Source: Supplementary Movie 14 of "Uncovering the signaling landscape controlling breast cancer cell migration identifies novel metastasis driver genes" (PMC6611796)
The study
The authors use RNAi (siRNA) to knock down about 4,200 cell signaling genes one at a time in two highly motile human triple-negative breast cancer cell lines, Hs578T and MDA-MB-231, and ask which genes influence how the cells migrate. Selected genes are then followed up by live imaging of single cells.

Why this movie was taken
It belongs to the live-imaging follow-up. It shows MDA-MB-231 cells stably expressing GFP (shown in grey; it marks the cells so they can be segmented and tracked), treated with a pool of siRNAs against BPTF, a transcription factor. About 65 h after transfection the cells were reseeded on fibronectin-coated glass-bottom wells. Single panel, widefield microscope, 20x objective, 2x2 stitched fields. One frame every 12 min; 59 frames, so about 11.6 h in all. No clock or scale bar is visible in the first and last frames. A separate movie shows the mock-transfected control of the same line.

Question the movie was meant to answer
How do individual MDA-MB-231 cells move over several hours when BPTF has been knocked down?

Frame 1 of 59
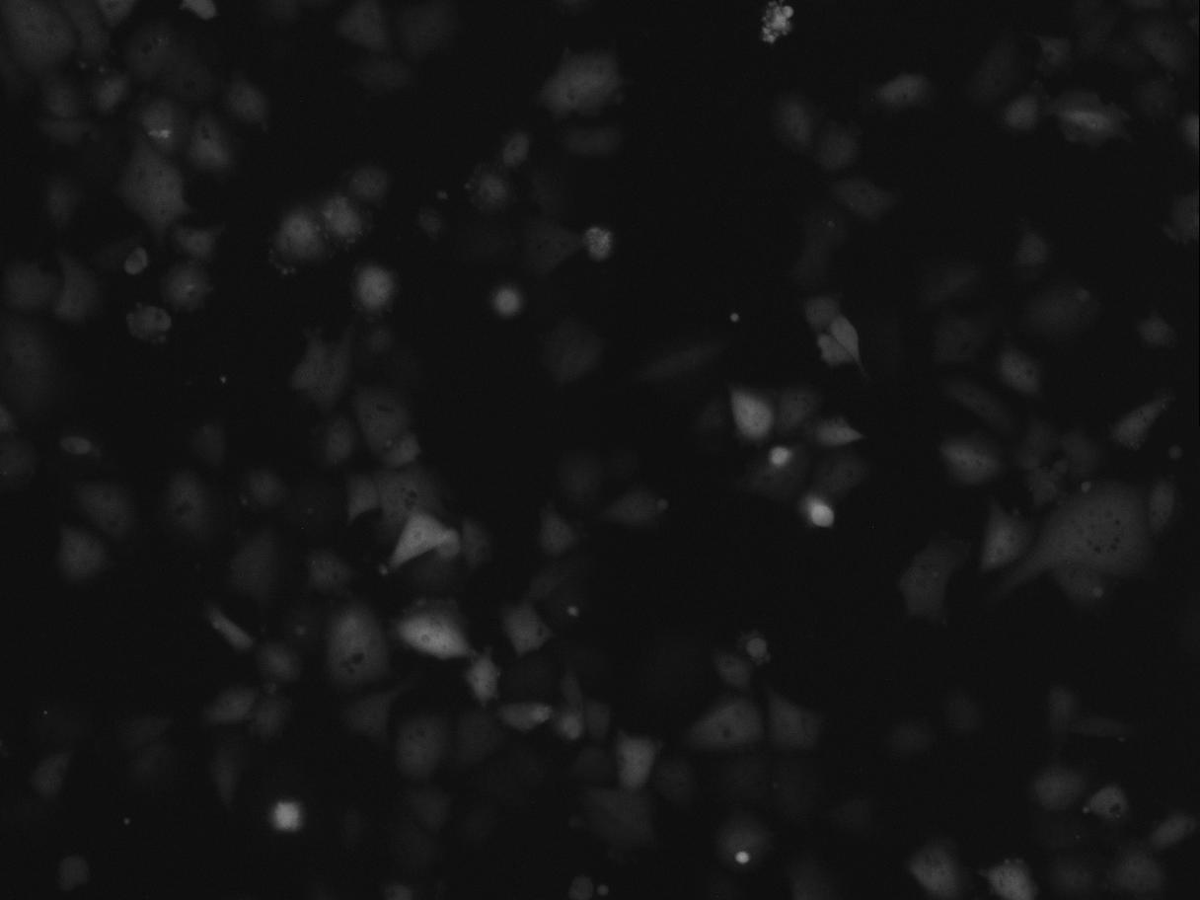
These MDA-MB-231 cells are mesenchymal-like breast cancer cells that usually migrate individually. In such cells, actin polymerization pushes a lamellipodium forward, integrins grip the fibronectin, and myosin II contraction pulls up the rear. BPTF sits upstream of this machinery: it is the large chromatin-reading subunit of the NURF remodeler, so its loss should alter movement slowly, through the genes a cell expresses, rather than by blocking a motor directly. The movie asks how cells move about three days into knockdown, although nothing here reports how much BPTF remains.

Most cells have already attached and spread, many into broad, flattened or polygonal shapes, with fewer spindles or tapered tails. One very large cell is drawn out into a long tapered process, so it is polarised, but a single frame cannot say whether that end leads or trails. Free cytoplasmic GFP brightens with both expression and cell thickness, so the compact bright cells are probably rounded, either entering mitosis or loosely attached. The clustered, blebbed bodies look like dying cells. Small dark holes inside several spread cells are probably vacuoles that exclude GFP. The cells are crowded in patches but have open substrate beside them, so there is room to migrate. Speed, persistence and any BPTF effect cannot be read from one frame, and the last needs the control movie.

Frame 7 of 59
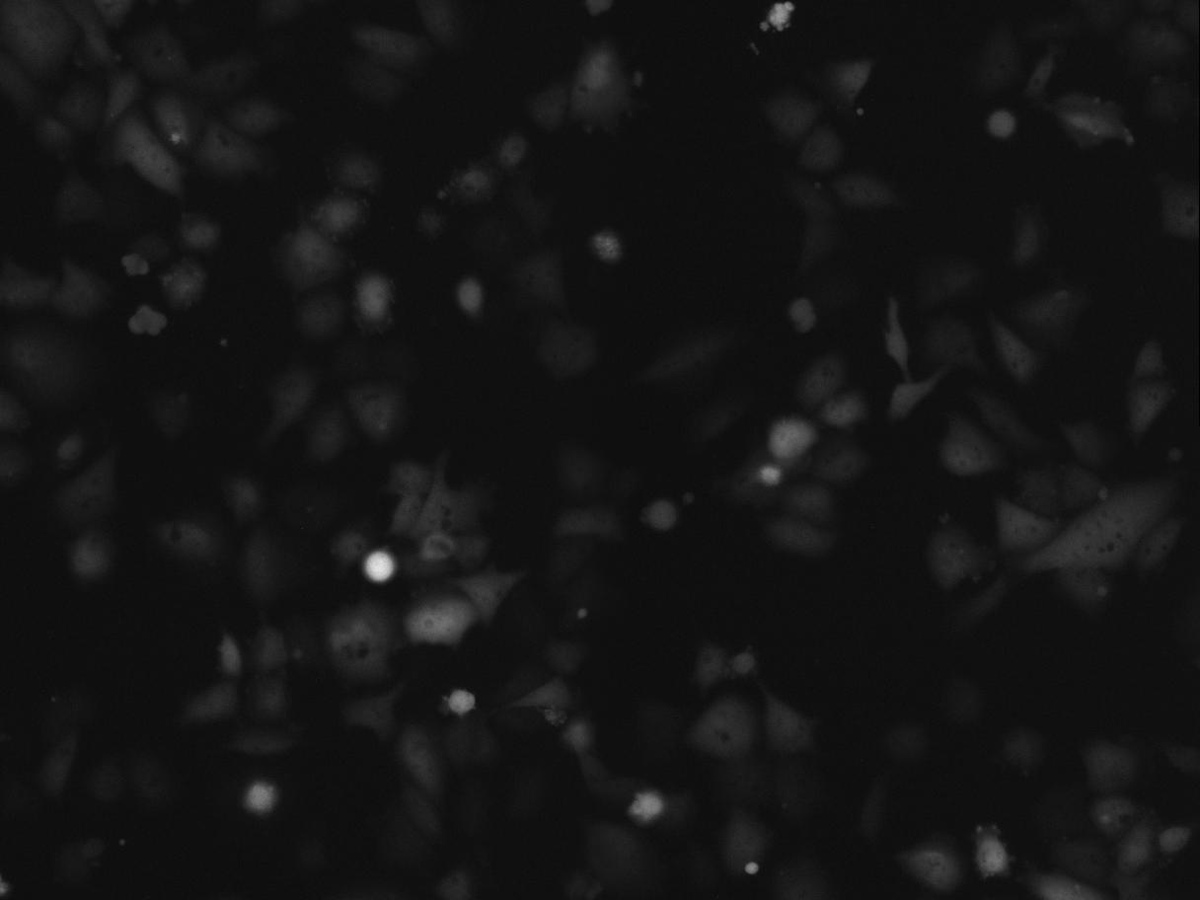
Over these 72 minutes the knockdown cells keep remodelling their shape and still crawl, so BPTF siRNA has not shut down the motility machinery. Two touching cells in the upper right-centre travel about a cell length across open substrate and stretch apart while a thin strand joins them, probably sisters or adherent neighbours. Another cell elongates, then settles against a large bright neighbour. The giant cell's tapered process lengthens by about one ordinary cell diameter into open substrate behind a rounded tip while its body narrows, so it is probably a protruding front rather than a tail.

A bright spindle cell keeps its elongated form for over half an hour, then becomes a sphere within one 12-min interval and stays round. That speed fits mitotic entry, when cells dismantle adhesions and stiffen their cortex, though detachment could look similar. Near the travelling pair, a compact bright cell gives way by frame 3 to two dim, spreading cells, probably daughters. Two other cells contract into bright, lumpy bodies, possibly mitotic, blebbing or early in death. The clustered blebbed bodies barely move, consistent with dying cells.

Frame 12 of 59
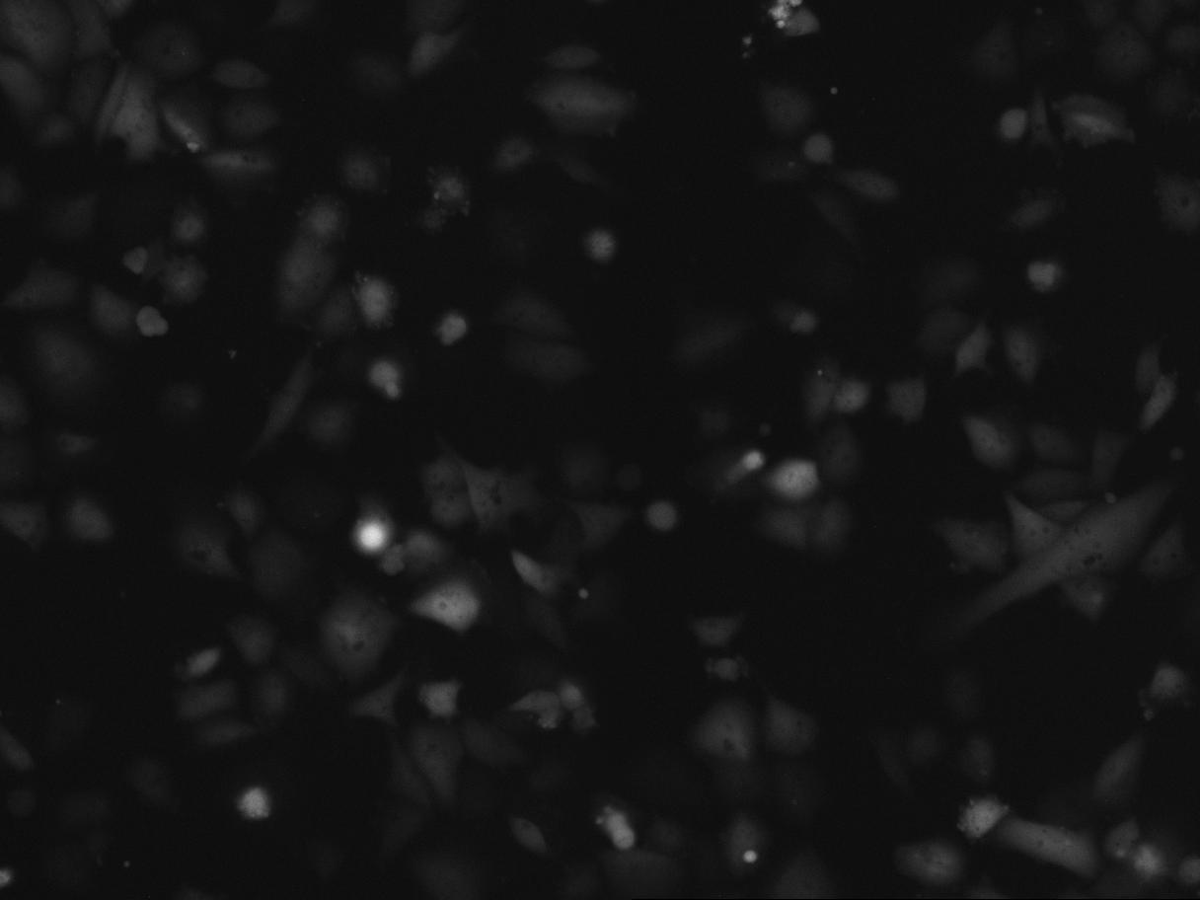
The knockdown cells keep crawling and reshaping while others divide, so BPTF siRNA has not visibly arrested either process. Near the travelling pair, a sphere elongates by frame 8 and becomes two equal spheres at frame 9, one of which is flattening by frame 12, as expected of mitosis and daughter re-adhesion. In the upper centre, another round cell also becomes two equal lobes at frames 9 and 10, but by frame 11 it is one sphere with the same total GFP. Its furrow probably regressed, though a loosely held cell that blebbed into two lobes could look similar. A spread left-centre cell rounds by frame 9 and becomes lobed by frame 12. A lumpy cell near the bottom edge smooths into a sphere, then elongates into two lobes, favouring mitosis over death; the other lumpy cell flattens back into a polygon without dividing.

The triangular cell beside the large bright neighbour thins into a spindle and pulls away within the hour, as expected of weak, short-lived contacts. The two strand-linked cells draw together, then probably separate. The giant cell's tapered process keeps extending into open substrate as its far end narrows to a point, so protrusion at that end probably leads.

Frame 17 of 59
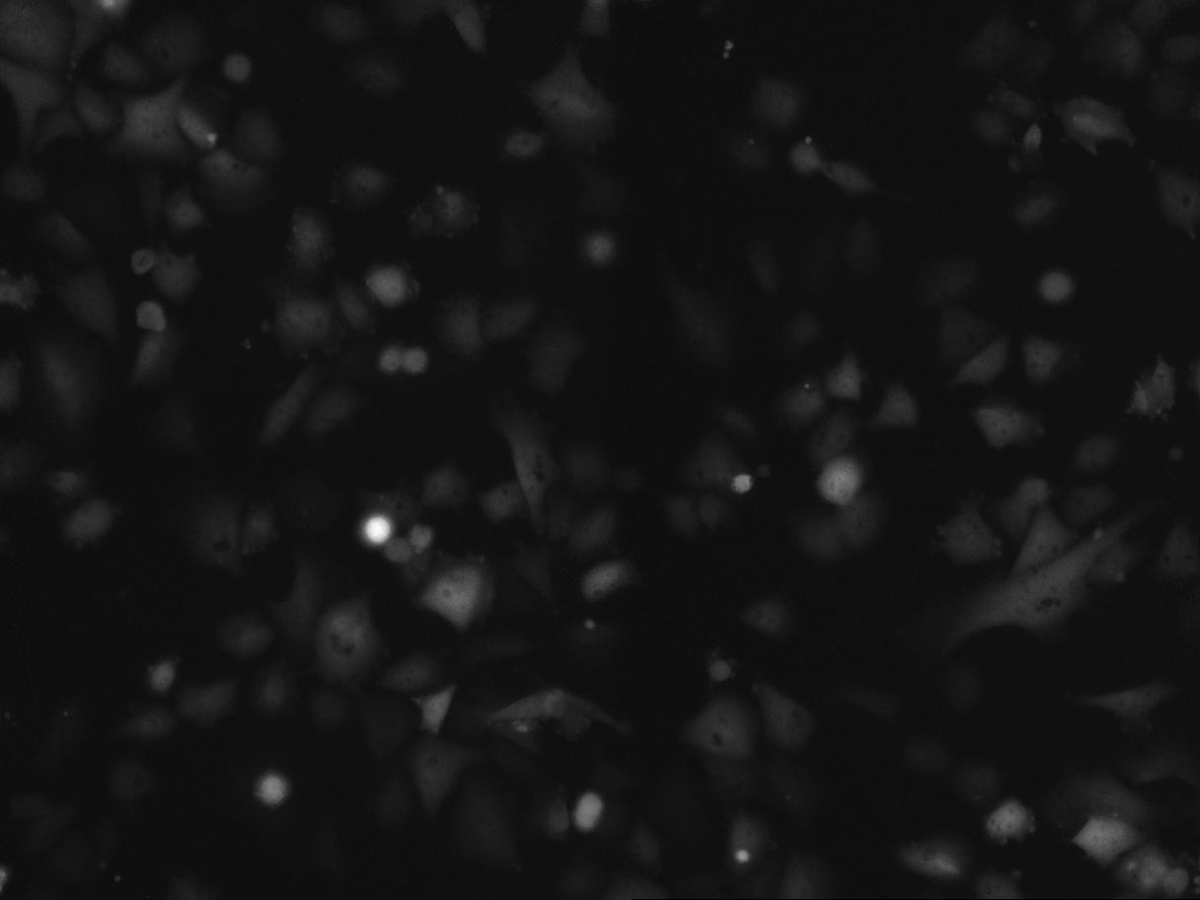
The knockdown cells are completing mitosis, which strengthens the case that BPTF siRNA does not generally block it. One round cell near the centre elongates by frame 13, becomes two separate spheres by frame 14, then blebs and flattens into two dim, spreading daughters by frame 17. That sequence fits spindle elongation, a fast actomyosin furrow and re-adhesion to fibronectin within about 50 minutes. A left-centre lobed cell rounds again before forming two clean spheres, so its first lobes were probably not the final furrow. The two-lobed cell near the bottom edge separates into two equal spheres by frame 13, which later press together into one oval outline; because separation came first, overlapping daughters are likelier than a regressed furrow. In the upper right, a broad cell that rounded within one interval just before this stretch stays spherical.

The giant cell's tapered end broadens as its opposite end narrows, and its vacuoles shift the same way, which supports that end as the front. Elsewhere a short spindle cell contracts, respreads and advances, while a polygonal one stretches into a spindle, so shape and polarity remain plastic.

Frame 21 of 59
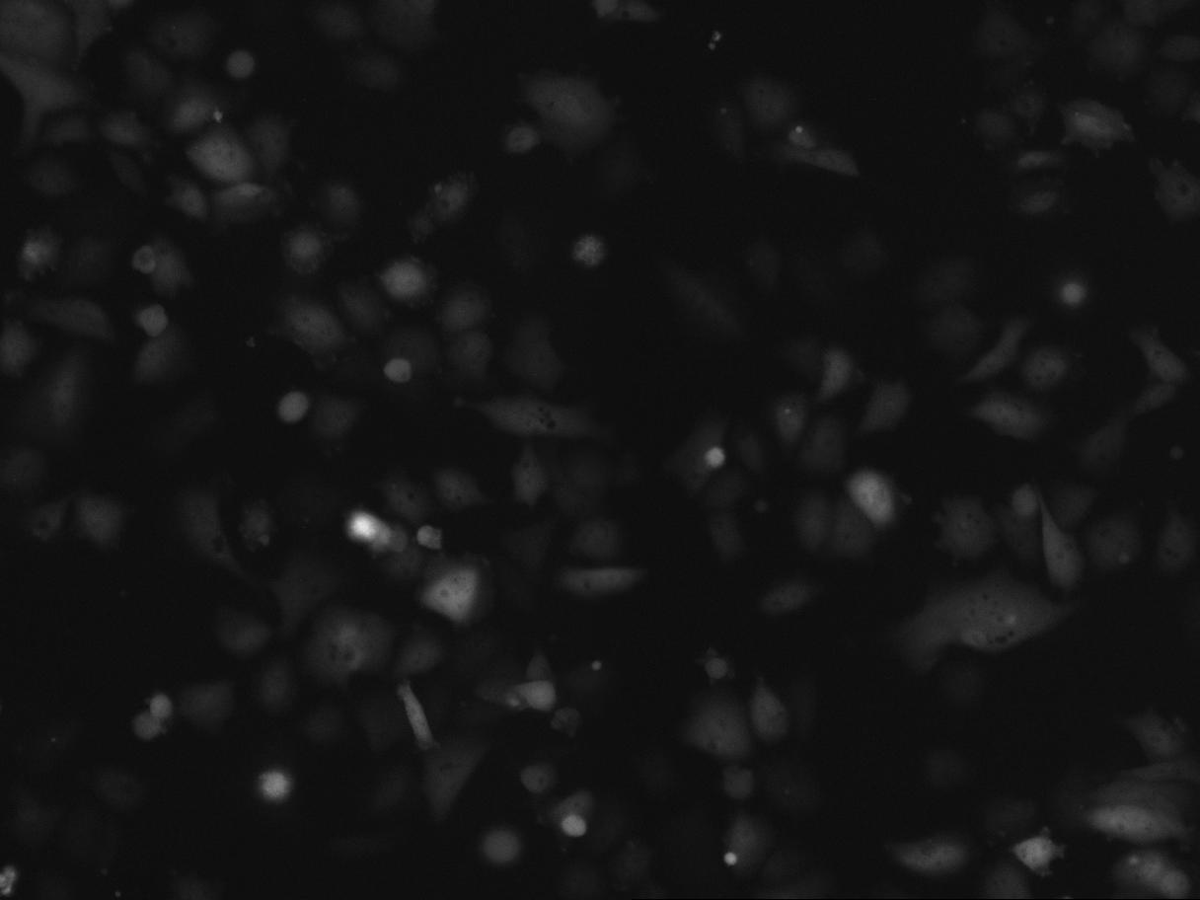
The giant cell now completes the rear half of its migration cycle. Its long arm retracts mostly within 24 to 36 minutes, while its broad opposite end spreads a little further and the vacuoles move that way. This fits a front at the broad end: adhesions under the arm probably released, letting actomyosin pull in the stored length, so its rear advances in bursts. The triangular cell against it narrows into a teardrop with a trailing thread and separates.

A vacuolated spindle cell near the centre shortens, then re-elongates almost at right angles, so these knockdown cells can still rebuild their polarity axis in under an hour.

Near the bottom edge, the pressed pair comes apart at frame 18, when one daughter flattens and the other stays compact, confirming that division. The very bright centre-left sphere, round since frame 5, shows two overlapping bodies by frame 19, one out of focus, so it has probably divided with one daughter lifted over the other. The left-centre sister spheres stay paired until frame 19; by frame 21 only one remains compact beside a dim, spread cell, probably its sister re-adhering first. Below them, an elongated cell becomes spherical by frame 21, probably entering mitosis. Other round cells persist without dividing, so mitotic delay or loose attachment remains possible.

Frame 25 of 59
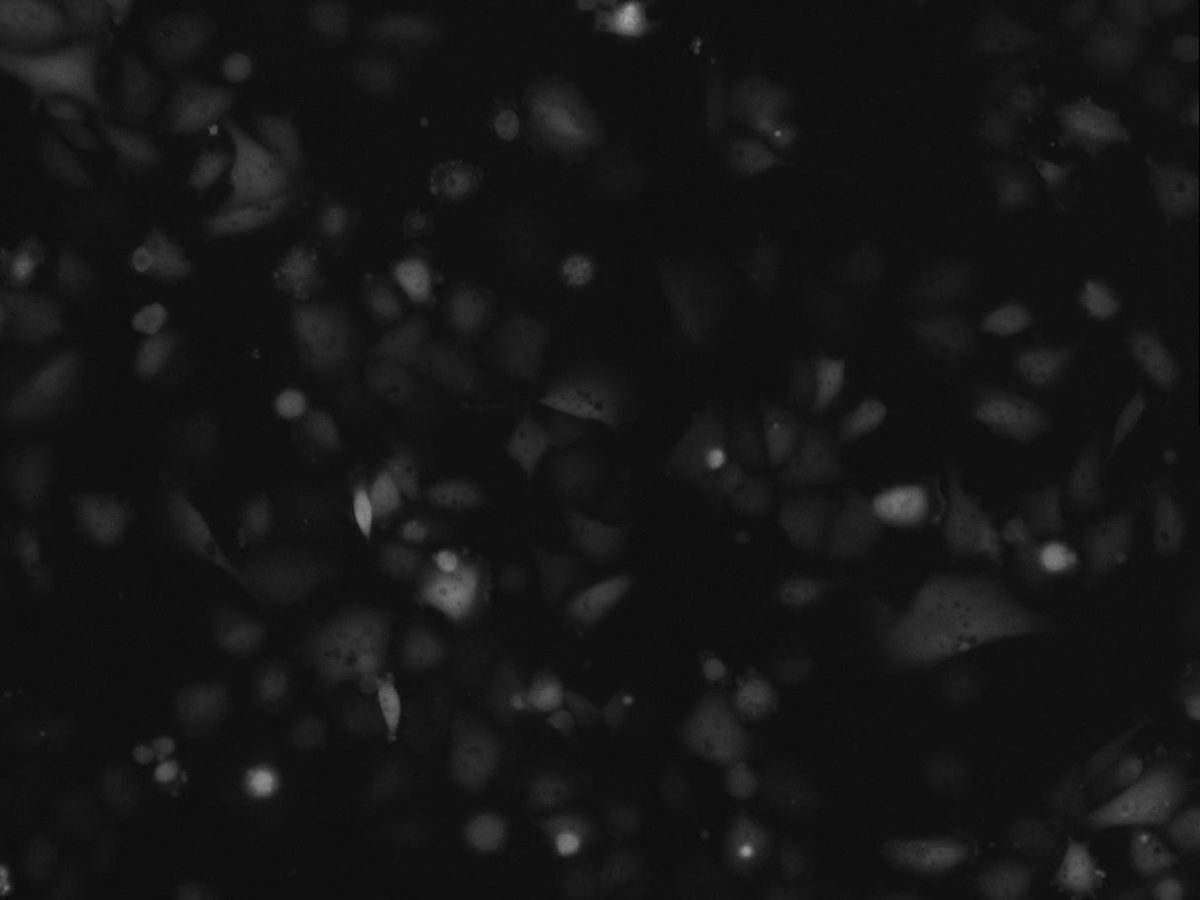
The knockdown cells are still cycling between rounded and adherent states. The very bright pair of bodies near the centre-left, seen overlapping at frame 19, comes down within one interval (frames 23 to 24) as a spindle and a compact round cell, which also flattens by frame 25. That fits two daughters of an earlier division re-adhering one after the other, though a neighbouring cell could supply one of the pair. The teardrop cell by the giant cell stays slender until frame 23, then contracts into a lumpy, then rounder, bright body, probably entering mitosis.

The vacuolated spindle cell crawls on, turning its front into a broad fan and leaving a thin thread behind, probably a retraction fibre still anchored to fibronectin: classic mesenchymal polarity. The giant cell widens further at its leading end, and its vacuoles follow.

Near the lower left, one of a touching pair of round bodies becomes two equal, smaller spheres at frame 25 after more than an hour as a sphere, so it has probably divided; its brighter partner keeps blebbing. Another round cell below the centre-left remains undivided, so mitotic delay or poor attachment stays open.

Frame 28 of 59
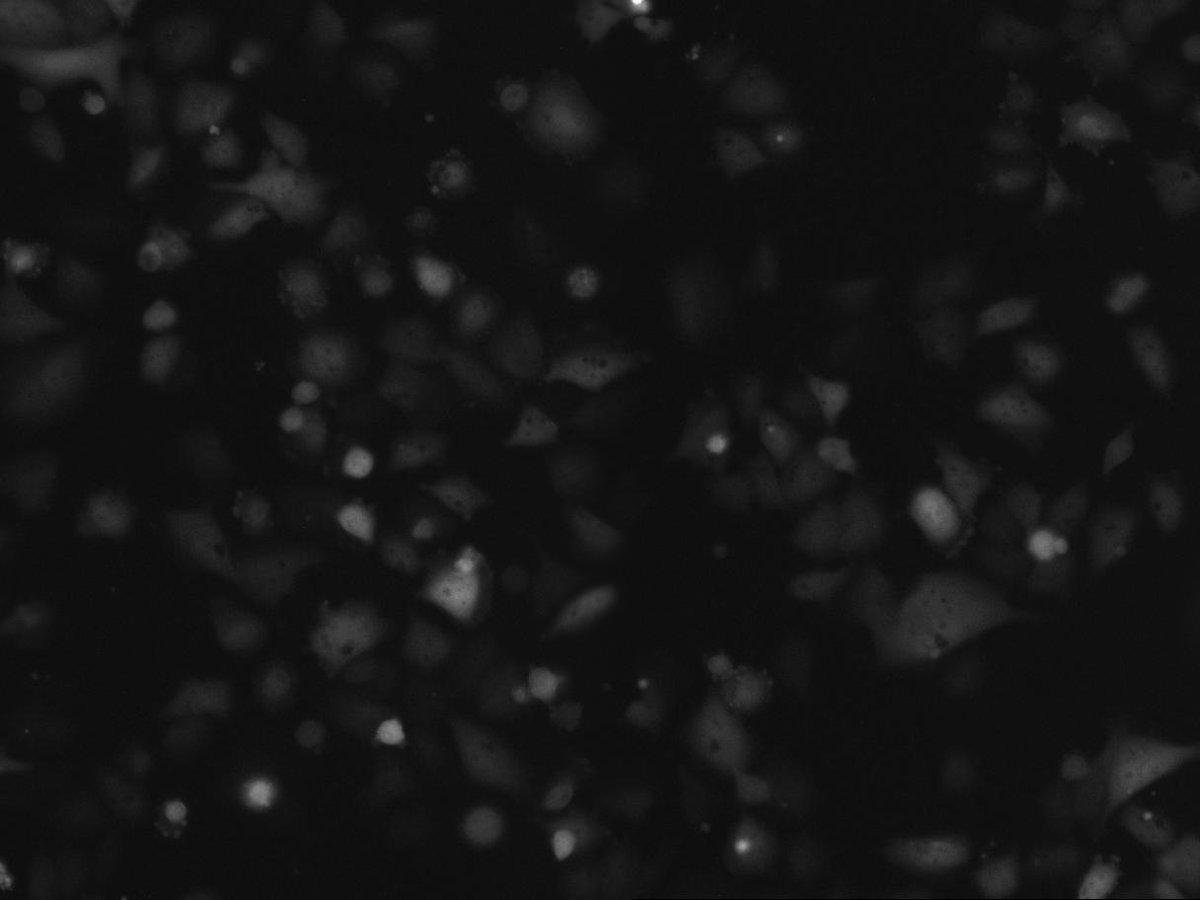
The cycle between rounding and re-adhesion continues in these knockdown cells, with another division now likely. A sphere left of the centre, probably the one that rounded by about frame 21, stays single through frame 27, then is replaced by two smaller, similar spheres. That fits cytokinesis after roughly an hour of rounding, and shows that some persistent round cells are slow rather than arrested. The two small lower-left spheres flatten into dim, spread cells by frame 27, confirming that they were daughters, while their bright neighbour stays round and blebbed.

The bright spindle and its compact partner separate, their similar brightness supporting sisterhood. However, the partner becomes spherical again by frame 28, so its earlier flattening was not stable re-adhesion; weak grip is likelier than another mitosis so soon. Below them, a spindle cell shortens from both ends over 36 minutes, leaving short stubs before rounding. This gradual contraction fits adhesion release, possibly before mitosis.

The fan-shaped vacuolated cell returns to a two-pointed form and its trailing thread disappears, probably released or retracted. The rounded former teardrop cell becomes unequally lobed, so blebbing now rivals mitosis.

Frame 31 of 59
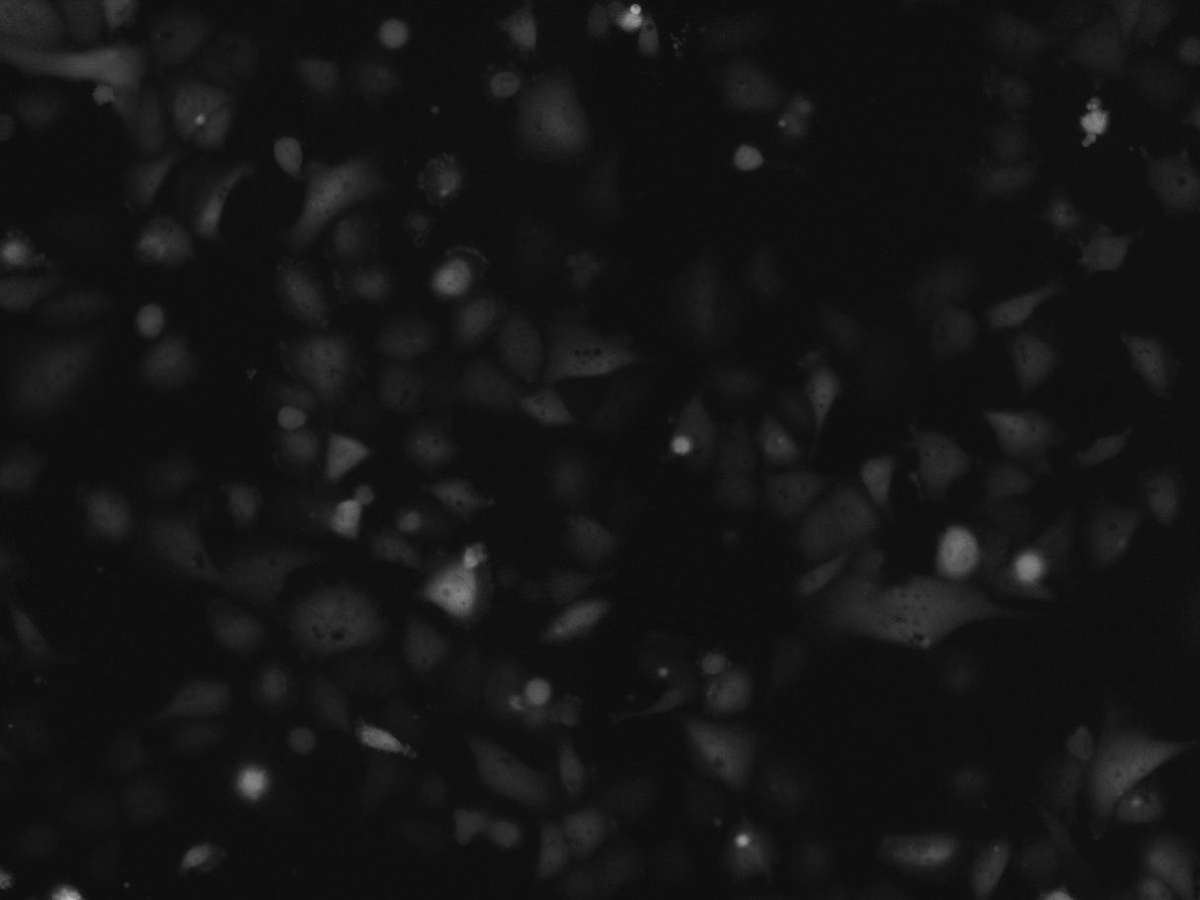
A knockdown cell near the bottom edge now starts to furrow. It has been spherical since about frame 21, some two hours, and by frame 31 becomes two lobes joined by a narrow waist, though one lobe is itself blebbed and division is not yet secure. It is the long-undivided round cell below the centre-left. The small sister spheres left of centre re-adhere unequally: one stays compact while the other is lost among dim, flattened cells.

Not all rounding ends in division. The spindle's compact partner respreads into a triangle within about 24 minutes, supporting weak grip. The upper-right cell that rounded at frame 12 has stayed compact and undivided for more than 3.5 h; it is a sphere at frame 30, then respreads as one cell by frame 31. Slippage out of a stalled mitosis or a long loss of adhesion both fit. Beside the giant cell, the former teardrop's lobes come and go, so blebbing remains as likely as furrowing.

Farther up, a spread cell collapses within one interval into bright, clustered bodies that hold about as much GFP as the cell did, so that cell itself has probably fragmented in apoptosis. Motility continues: a compact cell above the giant cell stretches into a spindle, then contracts into a triangle farther on, as in mesenchymal crawling.

